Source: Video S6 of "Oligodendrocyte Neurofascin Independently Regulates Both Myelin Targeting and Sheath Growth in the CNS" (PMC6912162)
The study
The authors ask how individual oligodendrocytes choose targets for myelin and regulate their sheaths in the living central nervous system, and what the cell adhesion molecule Neurofascin B does in this. They compare control zebrafish with animals in which it is depleted by a morpholino or mutated.

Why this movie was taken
It is a control example for following one myelin sheath over time. The animal is Tg(sox10:KalTA4, UAS:mEGFP), injected with a control morpholino. Membrane-tethered GFP, shown in greyscale, labels oligodendrocyte membrane, including processes and sheaths. Confocal time-lapse of the spinal cord in an anaesthetised, agarose-mounted animal, with imaging starting at about 2.5 days post-fertilization; lateral view, anterior left, dorsal up. Single panel. The printed clock runs from 00:00 to 06:03, presumably hours:minutes, over 67 frames (about 5.5 min per frame if evenly spaced; the methods state 10 to 12 min for comparison experiments, so the interval is unsure). No scale bar is visible.

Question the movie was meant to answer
How does an individual myelin sheath in a control animal behave over several hours, in length and position?

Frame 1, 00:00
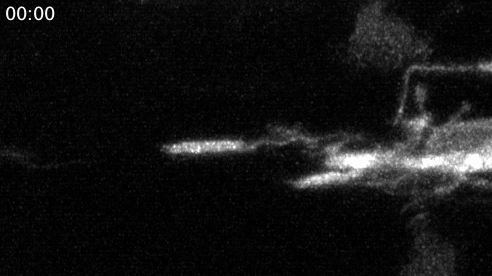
Oligodendrocytes in this 2.5-day zebrafish spinal cord are starting to myelinate axons, and the experiment asks how one of their sheaths changes in length and position when Neurofascin B is left intact. Each cell sends thin processes among the axons; where contact is stabilised, the process tip spreads around the axon, and its membrane wraps and extends along it. In other work, young sheaths lengthen, shorten or are withdrawn over hours, depending on adhesion and axonal signals. Neurofascin B is a candidate for the adhesion that helps the cell select an axon and keep the sheath there.

Membrane-tethered GFP reports only the sox10-lineage membrane, so the axons are unseen and their paths are inferred from the sheaths. A short, straight, evenly thick segment, probably a young sheath, already lies along the anteroposterior axis, apart from its neighbours. A thin process runs from its posterior end toward denser membrane, where several sheaths and processes probably overlap. A second segment tapers anteriorly just ventral to it. Dorsally, a slender process runs lengthwise, then bends sharply down toward a small membrane swelling, and short projections nearby suggest continued exploration. One frame cannot show which contacts are stable; the isolated sheath's free anterior end offers the clearest test of growth.

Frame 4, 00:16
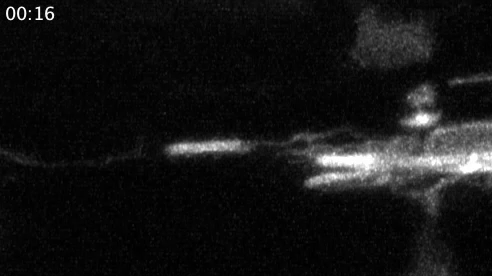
The oligodendrocytes keep their young sheaths in place while their thin processes go on sampling the surroundings within minutes. The isolated sheath holds almost the same length and position, so its grip on the presumed axon outlasts the remodelling of the fine process behind it, which has thinned and straightened. Adhesion probably anchors the sheath, but Neurofascin B's part cannot be read from this control alone.

The dorsal process is far less settled: it goes out of view, returns by 00:11 with its bent tip reaching down onto the membrane swelling, then ends short of it at 00:16. It is probably extending and retracting, though movement out of focus could contribute. The swelling itself persists and becomes brighter, and a rounded lobe now sits on its dorsal side where that tip had been, perhaps membrane of an early ensheathing contact. The ventral segment's anterior tip slips slightly posteriorly, while its neighbour just dorsal becomes better defined and reaches a little further anteriorly. From the anterior side, a faint process, probably from another cell, shortens by 00:05 and then advances, and now ends close to the isolated sheath, without clear contact.

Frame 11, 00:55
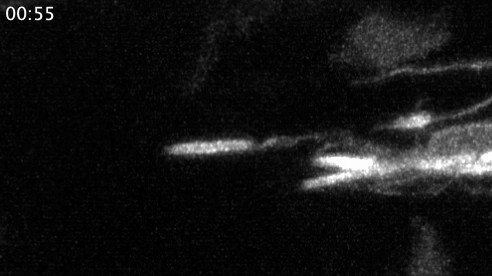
The oligodendrocytes are lengthening an established sheath while giving up weaker contacts. The isolated sheath keeps its anterior end fixed as its posterior end creeps toward its thin process, adding roughly a tenth to its length. The membrane is probably spreading along the same axon, so growth is so far one-sided, and not at the free anterior end I singled out at the start.

The faint process approaching from the anterior side stays close until 00:27, when a second thread runs beside it, then withdraws stepwise to a trace at 00:49 and is out of view at 00:55, so no lasting contact is visible.

The dorsal swelling now looks more like an early sheath: its rounded dorsal lobe shrinks to a thin, short-lived projection while the body stretches along the anteroposterior axis, with fine extensions at both ends. Its posterior process becomes visible only from 00:49, by growth or by coming into focus. Above it, another slender process reaches forward at 00:38, is gone by 00:49 and is back at 00:55. The fine branches that ran ventrally from the dense membrane are lost after 00:38. The paired ventral segments barely change.

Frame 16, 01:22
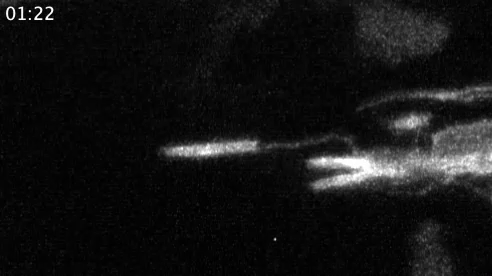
The oligodendrocytes are adjusting each young sheath separately. The two ventral segments move in opposite directions: the dorsal one's tip creeps anteriorly while its partner's pulls back, so the dorsal one now reaches slightly further. Tissue drift cannot explain this; growth and retraction are probably set locally, at each axon contact. The isolated sheath lengthens by about another tenth, slowly until about 01:11 and mainly posteriorly; any anterior gain is near the measurement limit. Its connecting process thins to a fine arch that enters the dense membrane, so this slender link is probably its supply route from the cell body.

The small dorsal swelling loses its posterior extension by 01:00 and its dorsal projection soon after. Its body persists without lasting elongation, which weakens my early-sheath reading. Faint threads run ventrally from it toward the dense membrane, so it may be fed from there.

The dorsal process extends anteriorly until 01:00, withdraws from view by 01:11, then a forked process advances along a more ventral path, consistent with continued axon sampling.

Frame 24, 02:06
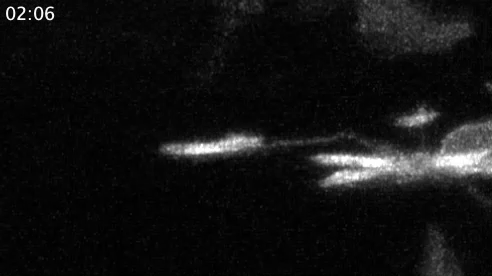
The oligodendrocytes keep their sheaths while abandoning a long exploratory process. The dorsal process advances by more than one isolated-sheath length between 01:22 and 01:28, reaches its furthest anterior point around 01:33 above the isolated sheath, then shortens progressively and is out of view by 01:55. It was thin, wavy and tapered, with no cylindrical thickening, so it probably sampled its surroundings without stabilising a contact. The stepwise loss of its tip favours retraction, though the last part could have left the focal plane.

The isolated sheath barely lengthens, by a few per cent at most. Its membrane signal nevertheless starts to climb after 01:50, and a broader patch bulges from its posterior half by 02:06. The paired ventral segments and the dorsal swelling do not brighten, so membrane is perhaps being loaded into this sheath or wrapped around its axon, although a local change of focus could add to the signal. Its anterior end holds, and its connecting process remains.

The two ventral tips and the dorsal swelling all shift slightly posteriorly, as does the edge of the smooth, rounded domain that is probably a cell body. This shared motion suggests local tissue movement, so I would not read it as active sheath retraction. The swelling still neither elongates nor disappears, so its fate remains open.

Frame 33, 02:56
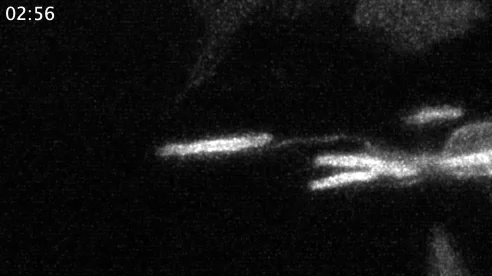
The oligodendrocytes are extending several young sheaths, including the small dorsal contact. Its membrane changes from a lumpy swelling to a straight rod roughly a third longer, mostly between 02:12 and 02:17, and it largely keeps that length. This restores the early-sheath reading I had weakened: membrane is probably spreading along an axon. The fine ventral thread is no longer clearly resolved after 02:23, so its link to a cell body is uncertain.

The isolated sheath lengthens by about another tenth, again mainly posteriorly, while its thin connecting process persists. Its local bulge evens out along the shaft, and its summed membrane signal levels off by about 02:40 at some 40% above its 01:50 value. Membrane has probably entered the sheath faster than it lengthened, perhaps as added wraps, though wraps cannot be resolved here.

The more ventral of the paired segments advances anteriorly after 02:23 and overtakes its partner, whose tip barely changes. Its earlier retreat was therefore reversible, and tissue movement alone cannot explain the difference.

Dorsally, a branched process appears at 02:12, is reduced to one visible branch by 02:23 and is gone by 02:28; another is glimpsed just above the small dorsal sheath at 02:50 and gone at 02:56. Their short stays suggest unsuccessful exploration, although movement through focus is possible.

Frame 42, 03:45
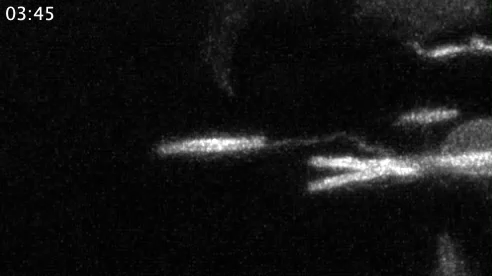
The oligodendrocytes hold their young sheaths almost unchanged while exploration resumes above them. The isolated sheath stops its net lengthening: its anterior end holds, and its posterior end settles slightly short of where it was at 02:56, a change too close to measurement scatter to call retraction. Growth so far has therefore come in bouts, perhaps paced by membrane supply or local axonal signals. Its connecting process persists but is remodelled, developing a sharper bend and joining the dense membrane further posteriorly, so sheath and link can change independently.

The small dorsal sheath keeps its rod shape and length, supporting a stabilised contact. Its slight anterior shift resembles that of the ventral pair, so tissue movement is likely.

Dorsally, a process is glimpsed at 03:12, is gone at 03:18 and reaches forward just above the small dorsal sheath by 03:29. At 03:34 and 03:40 a ventral branch ends at or very near that sheath's posterior end, beside a forward branch at 03:40; the ventral branch is gone at 03:45. The remaining branch looks thicker, possibly from an early contact, though better focus could produce this. A faint process from the anterior side is also back at 03:40, far from the isolated sheath, and gone at 03:45.

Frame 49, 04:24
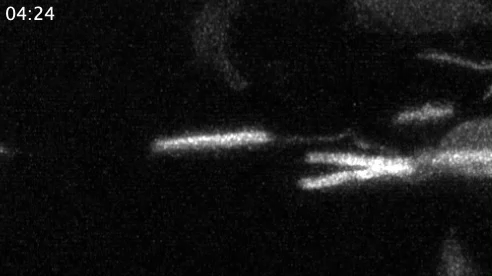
The oligodendrocytes resume lengthening the isolated sheath while their searching processes again come and go. The sheath gains about a tenth in length, mostly between 03:56 and 04:13, then holds. Its posterior end advances against a slight anterior shift of the small dorsal sheath, so this growth is real. The anterior end moves about as far as that shift and need not have grown. This second bout, again at the end nearest the connecting process, would fit membrane delivered in pulses, but the sheath's summed membrane signal hardly rises, so it may instead be spreading membrane it already holds. The process itself kinks sharply by 04:13 and partly relaxes, but remains attached.

The more ventral of the paired segments extends further ahead of its partner, beyond the shared shift, while the small dorsal sheath does not grow.

The dorsal branch I thought might be thickening on a contact is almost gone by 03:51, which argues against stabilisation. A slender process reaches forward at 04:07, is lost by 04:18, and another reaches forward at 04:24. A faint process repeatedly approaches from the anterior side, furthest at 04:07, without reaching the isolated sheath.

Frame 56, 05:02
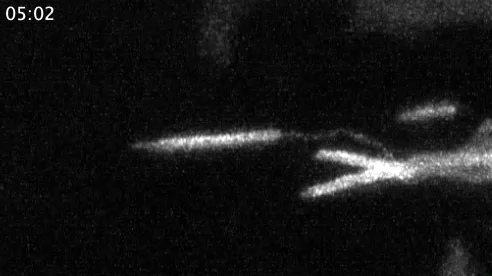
The oligodendrocyte now lengthens the isolated sheath at both ends, by roughly a quarter overall counting its thin new tip, its largest gain so far. The posterior end creeps back gradually, further than the slight posterior shift of the small dorsal sheath. The long-static anterior end stays nearly fixed until 04:51, then sends out a thin, tapering tip by 04:57, moving against that shift. The free end I had seen as inactive can therefore grow. The taper suggests a thin leading membrane spreading along the axon before fuller wrapping, though a focus change could have revealed some of it. The connecting process stays attached throughout.

From about 04:35 the rounded domain that is probably a cell body flattens and recedes posteriorly, by moving, reshaping or leaving the focal plane. The isolated and small dorsal sheaths do not follow it, so their positions are probably fixed by their axons.

The more dorsal of the paired segments shortens slightly beyond the shared shift, while its partner's tip swings ventrally without clear extension. The small dorsal sheath keeps its length.

The dorsal process hooks back on itself at 04:29, lengthens the returning limb, and is gone by 04:46. The process from the anterior side is glimpsed between 04:40 and 04:51 but does not reach the sheath, so the late tip growth shows no visible link to contact between them.

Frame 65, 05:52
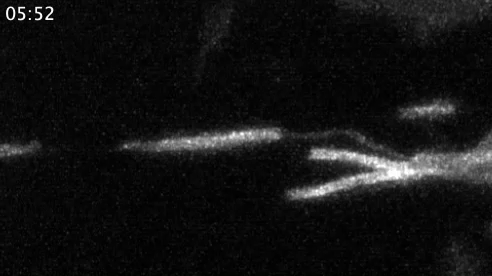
The oligodendrocyte keeps extending the isolated sheath, now mainly at its anterior end, adding roughly a tenth to its length by about 05:41 and then holding. The small dorsal sheath shifts anteriorly and returns, so drift does not explain the gain. The tapered tip persists, advances and roughly doubles its signal between 05:02 and 05:13, making a mere focus change at 04:57 less likely; membrane is probably filling in behind an edge that spreads forward along the axon. The middle of the sheath dims by about a quarter and its summed signal does not rise lastingly, so some membrane may be redistributed from the shaft, although other segments dim a little too. The posterior end barely moves, so growth has switched ends while the connecting process stays attached. The presumed cell body has almost left view.

Both ventral segments also extend anteriorly, the more ventral one further, and they separate further back toward the cell body, perhaps following diverging axons.

From the anterior side, processes come and go: one at 05:08, two parallel threads at 05:30, almost none by 05:41, two again at 05:46. At 05:52 a thicker, brighter segment lies nearly in line with the isolated sheath, perhaps a new contact on the same axon. A gap remains, and a single view does not show stability. Far dorsally, a hooked process appears at 05:30 and is gone by 05:41.

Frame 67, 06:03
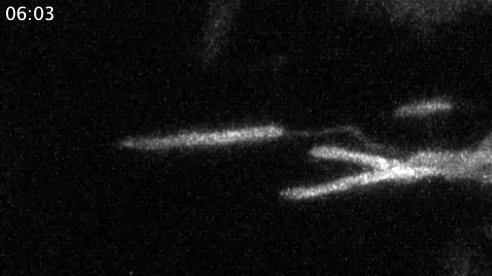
The oligodendrocyte ends the movie holding its lengthened isolated sheath in place: both ends stay where they were at 05:52. The anterior tip keeps its taper, and its brightness and thickness vary from frame to frame without a trend, so further wrapping there is not shown over these last minutes. The connecting process stays visible but changes its bend and fades near the dense membrane.

The more ventral of the paired segments gains slightly anteriorly by 05:57, before the small dorsal sheath shifts, while its partner holds. The gain is a faint tip ahead of the brighter shaft, resembling the way the isolated sheath began its own anterior extension.

The thicker anterior segment I suggested might be a new contact on the same axon is gone by 05:57, so it was not stabilised there. A thin thread then reaches further toward the sheath along a more ventral path, and is gone by 06:03.

Over six hours this control sheath grew in bouts, first posteriorly and later anteriorly, and was never withdrawn, while searching processes came and went. Sustained adhesion probably separates the two, but Neurofascin B's share requires the depleted animals.

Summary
Oligodendrocytes sample axons with thin processes, keep a few contacts, and spread membrane along those as sheaths. Membrane-tethered GFP shows both steps here, although the axons are unseen. Exploratory processes repeatedly advanced and disappeared within minutes, including a long dorsal one that reached furthest at about 01:33 and was gone by 01:55; some losses may be movement out of focus. The isolated sheath persisted throughout. It lengthened mainly posteriorly until about 02:56, held until 03:45, and resumed posterior growth by 04:13. It then sent out a tapered anterior tip by 04:57, which filled in by about 05:13, extended until about 05:41 and held to 06:03. Its membrane signal rose some 40% between about 01:50 and 02:40, without a matching rise in its neighbours. A small dorsal swelling became a rod around 02:12–02:17, then kept its length. Of the paired ventral segments, the more ventral one retreated early, then advanced well past its partner. Sheaths therefore changed separately, probably through local adhesion, axonal signals and membrane supply, none of which was measured.

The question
This control sheath was stable in position and grew to nearly twice its starting length over six hours, with pauses and no withdrawal. The frames at 00:00, 01:22 and 02:56 show mainly posterior lengthening; those at 02:56, 05:02 and 06:03 show that the later gain was mostly anterior. Over the whole movie the two ends contributed comparably, and the sheath kept to the same straight path, with only small shifts shared with neighbouring tissue.

The movie answers the question clearly for this sheath, but only partly for control sheaths generally: it is one example, without a scale bar for absolute rates. In other zebrafish work, most early ensheathments are lost (PMC10198724), so a sheath that persists from start to end is a selected survivor. The movie says nothing directly about Neurofascin B, which requires the depleted animals.

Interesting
1. The connecting process joins the isolated sheath at its posterior end throughout, even as that end advances. The stretch of process behind the sheath may lie on the axon and be converted into sheath. The observation is fairly secure, the mechanism a guess. Labelling the axon and photobleaching marks on the process and sheath would test it.

2. The sheath seems to load membrane first and spread it later. Its summed signal climbs between 01:50 and 02:40 while its length changes little, then shows no lasting rise while it becomes about half as long again and growth switches to the anterior end, where the shaft dims as the tip fills. I am confident of the switch of ends, less so of loading, because focus and general dimming also affect the signal. Full-volume imaging of many sheaths, with photobleaching marks and axonal calcium or vesicle-release reporters, would separate membrane supply from axonal cues.

3. The small dorsal sheath stays near constant length after 02:23, with no visible link to a cell, while the isolated sheath grows. It may be a paused sheath, a less permissive axon, or one whose link is out of focus. Confidence is moderate. Full-volume imaging of single-cell labels, followed to later days, would show its parent cell and fate.

